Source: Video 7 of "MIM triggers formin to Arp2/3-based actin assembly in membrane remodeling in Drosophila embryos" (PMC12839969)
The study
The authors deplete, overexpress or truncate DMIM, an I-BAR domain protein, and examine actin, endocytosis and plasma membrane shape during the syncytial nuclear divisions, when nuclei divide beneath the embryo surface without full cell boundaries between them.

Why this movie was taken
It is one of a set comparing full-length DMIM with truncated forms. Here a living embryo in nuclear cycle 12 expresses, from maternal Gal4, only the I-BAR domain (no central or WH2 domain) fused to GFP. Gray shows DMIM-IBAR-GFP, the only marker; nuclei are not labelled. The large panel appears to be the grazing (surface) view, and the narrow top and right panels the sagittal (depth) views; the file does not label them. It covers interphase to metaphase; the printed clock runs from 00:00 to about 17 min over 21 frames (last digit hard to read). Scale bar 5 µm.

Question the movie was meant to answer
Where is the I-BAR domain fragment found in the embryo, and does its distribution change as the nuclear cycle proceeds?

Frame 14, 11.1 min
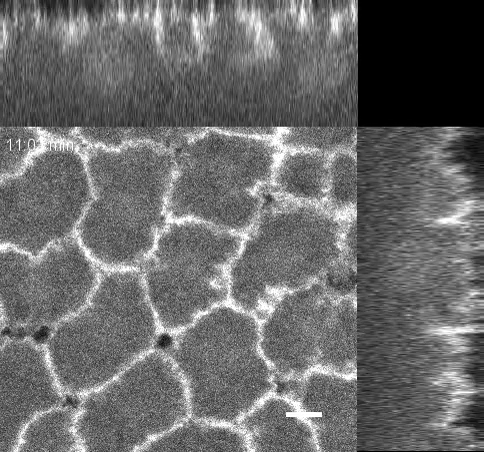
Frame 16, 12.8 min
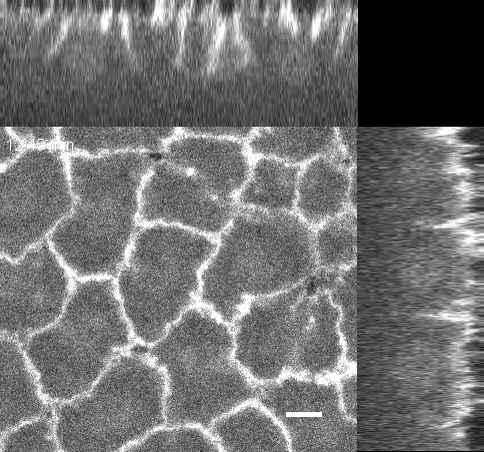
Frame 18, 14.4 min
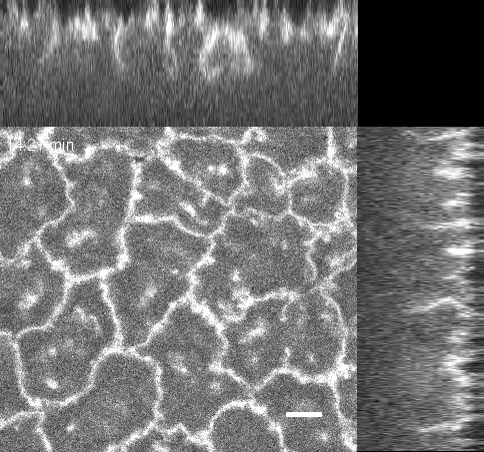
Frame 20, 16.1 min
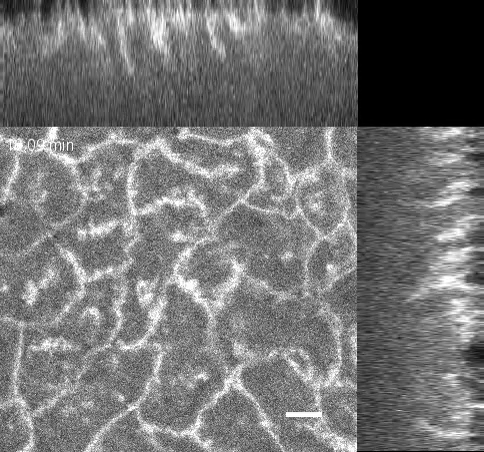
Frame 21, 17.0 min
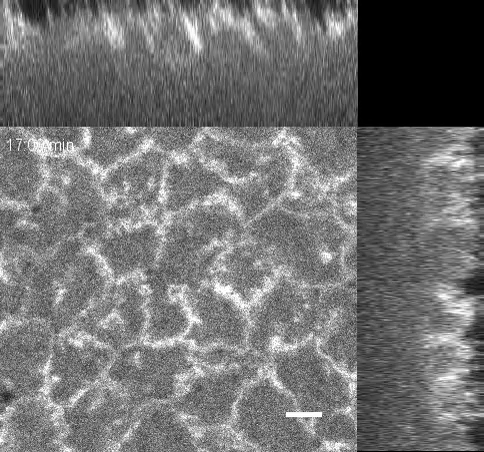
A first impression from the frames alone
A furrow-like line forms across a cap that held a single nucleus. Frames show separate spots inside this cap at 11.9 min, a beaded line at 12.8 min, and a nearly continuous line joining the borders at both ends by 13.6 min. A less regular version remains at 14.4-16.1 min. At 10.2 min this cap contained one dim nucleus, and the line crosses where it lay. Syncytial divisions normally place furrows between neighbouring spindles, not across one mitotic territory. Inference: it is an apical fold caught at the plane, perhaps stabilised by excess I-BAR, or an ectopic furrow lying over the spindle. The line assembles from spots while most other caps are still clear, so it differs from the general fold entry at 14.4 min.

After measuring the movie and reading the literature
A shallow membrane line briefly crosses one cap
In one fly embryo making a membrane-binding protein fragment, a line of membrane briefly crosses the surface territory of a single dividing nucleus; where the side view cuts it, it is shallower than a neighbouring furrow, so a surface fold is more likely than a true furrow, but this is not proven.

Each nucleus in the early fly embryo lies under its own cap of membrane, with furrows between neighbours. The question is whether a line seen across one cap is a fold or a misplaced furrow. The deciding tests, depth at the line's centre and its angle to the spindle, cannot be made with these files: nuclei and spindles are unlabelled, and only two fixed side sections are supplied.

The line itself is real, but it is 1 closed line in about 11 caps of 1 embryo. The cap held one nucleus in frames 11-13. Spots appear in frame 15, a beaded row in 16, and a line meeting both borders in 17-18. The weakest point is 33 and 40 grey levels above cytoplasm, against 59 and 43 for a nearby border, and falls to 1 in frame 19. Chords through other caps are less bright (0.00-0.29 against 0.55).

One side section, at x=180, cuts the line's left third. There it is a stub hanging from the apical band, reaching 1.3 and 1.9 µm below the plane in frames 17-18, while the furrow bordering the same cap reaches 2.7 and 3.0 µm. The order is stable over thresholds 20-55 but not at 70. This is not a clean verdict. Of 27 other peaks in those frames, 20 reach at least 2.0 µm and 7 at most 1.0 µm; the line lies between. It also deepens from frame 16 to 18 and is as bright as a border. These points favour an incipient furrow.

Context favours a fold. In the next frame, spots and strips enter nearly all caps (4 to 27 blobs), and the tGPH control does the same in mitosis (12, 28, 59). Another cap here carries an unclosed line. However, the control shows no closed line, and its basin count stays flat. Closure was seen in 0 of 5 other movies, precursors in 3 of 5.

The paper does not describe the line. Its IBAR-GFP panels in Figs 3 I and S6 show clear caps; Fig. 2 shows convoluted apical membrane over metaphase caps. Published work covers inward tubules of villous apical membrane at cellularization and furrow retraction from anaphase, but I found no line across one mitotic cap.

Verdict: the line is confirmed. An apical fold is the better reading (about 65%), an ectopic furrow remains possible (about 20%). Whether I-BAR causes or stabilises it is untested.

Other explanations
1. Ectopic, incipient furrow over the spindle, about 20%. For: meets both borders, deepens for three frames, intermediate depth, border-like brightness, no closed example in the control. Against: shallower than the adjoining furrow, loses continuity by frame 19, centre and spindle not seen.
2. Early cleavage between sisters in anaphase or telophase, about 8%. For: bisects the cap, 3-4 frames after the last frame with a visible nucleus. Against: furrows retract from anaphase in published work (PMC5786337); neighbours that broke down in the same interval show no closed line in frame 17.
3. Border between two nuclei, one out of focus, about 4%. Against: no second dark area in this cap in frames 11-13. Still possible in the upper-right cap.
4. Drift, focus or display artefact, about 3%. Against: section positions stable; neighbouring caps clear in frame 17. The apical-surface position was too noisy to exclude a small local dip.
5. Excess I-BAR makes or stabilises the line: not an alternative shape but a cause; untested with 1 event in 1 embryo.

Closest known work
Nearest opened: PMC12839969 (source; text, Figs 2, 3, 9, S6). Same: embryo stage, marker, convoluted apical membrane. Left as new: one line joining both borders of a single-nucleus cap.
PMC3753550 (opened, passages): villous apical membrane with tubular invaginations. Differs: cellularization, no line.
PMC5786337 (opened, passages): furrow ingression and retraction through cycles 10-13. Differs: furrows between nuclei.
PMC8149123 (opened, passages): actin caps elongate, lose central actin, fragment. Differs: actin, no membrane line.
PMC4359736 (opened, passages): dynamin and metaphase furrows; no intracap furrow in passages read.
PMC10153138 (abstract only): Bitesize loss destabilises furrows; missing, not extra, furrows.

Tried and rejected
Compartment counts by threshold vary with border gaps. Basin counts by persistence: Video 1 steady; this movie rises in frame 17 but also dips in frames 14-15 where borders gap; Video 6 unusable because of low contrast (up to 76 basins). Automatic apical-surface position too noisy. Seed and chord ends were placed by eye; the bottleneck test was run on this one cap only, not on control caps. Earlier wording corrected: I had given other borders as 1.6-6.9 µm deep, but some peaks are shallower; I had said control chords were at most half as bright, but 0.29 against 0.55 is just over half. Side-view pixel size in depth is assumed equal to that of the surface view.

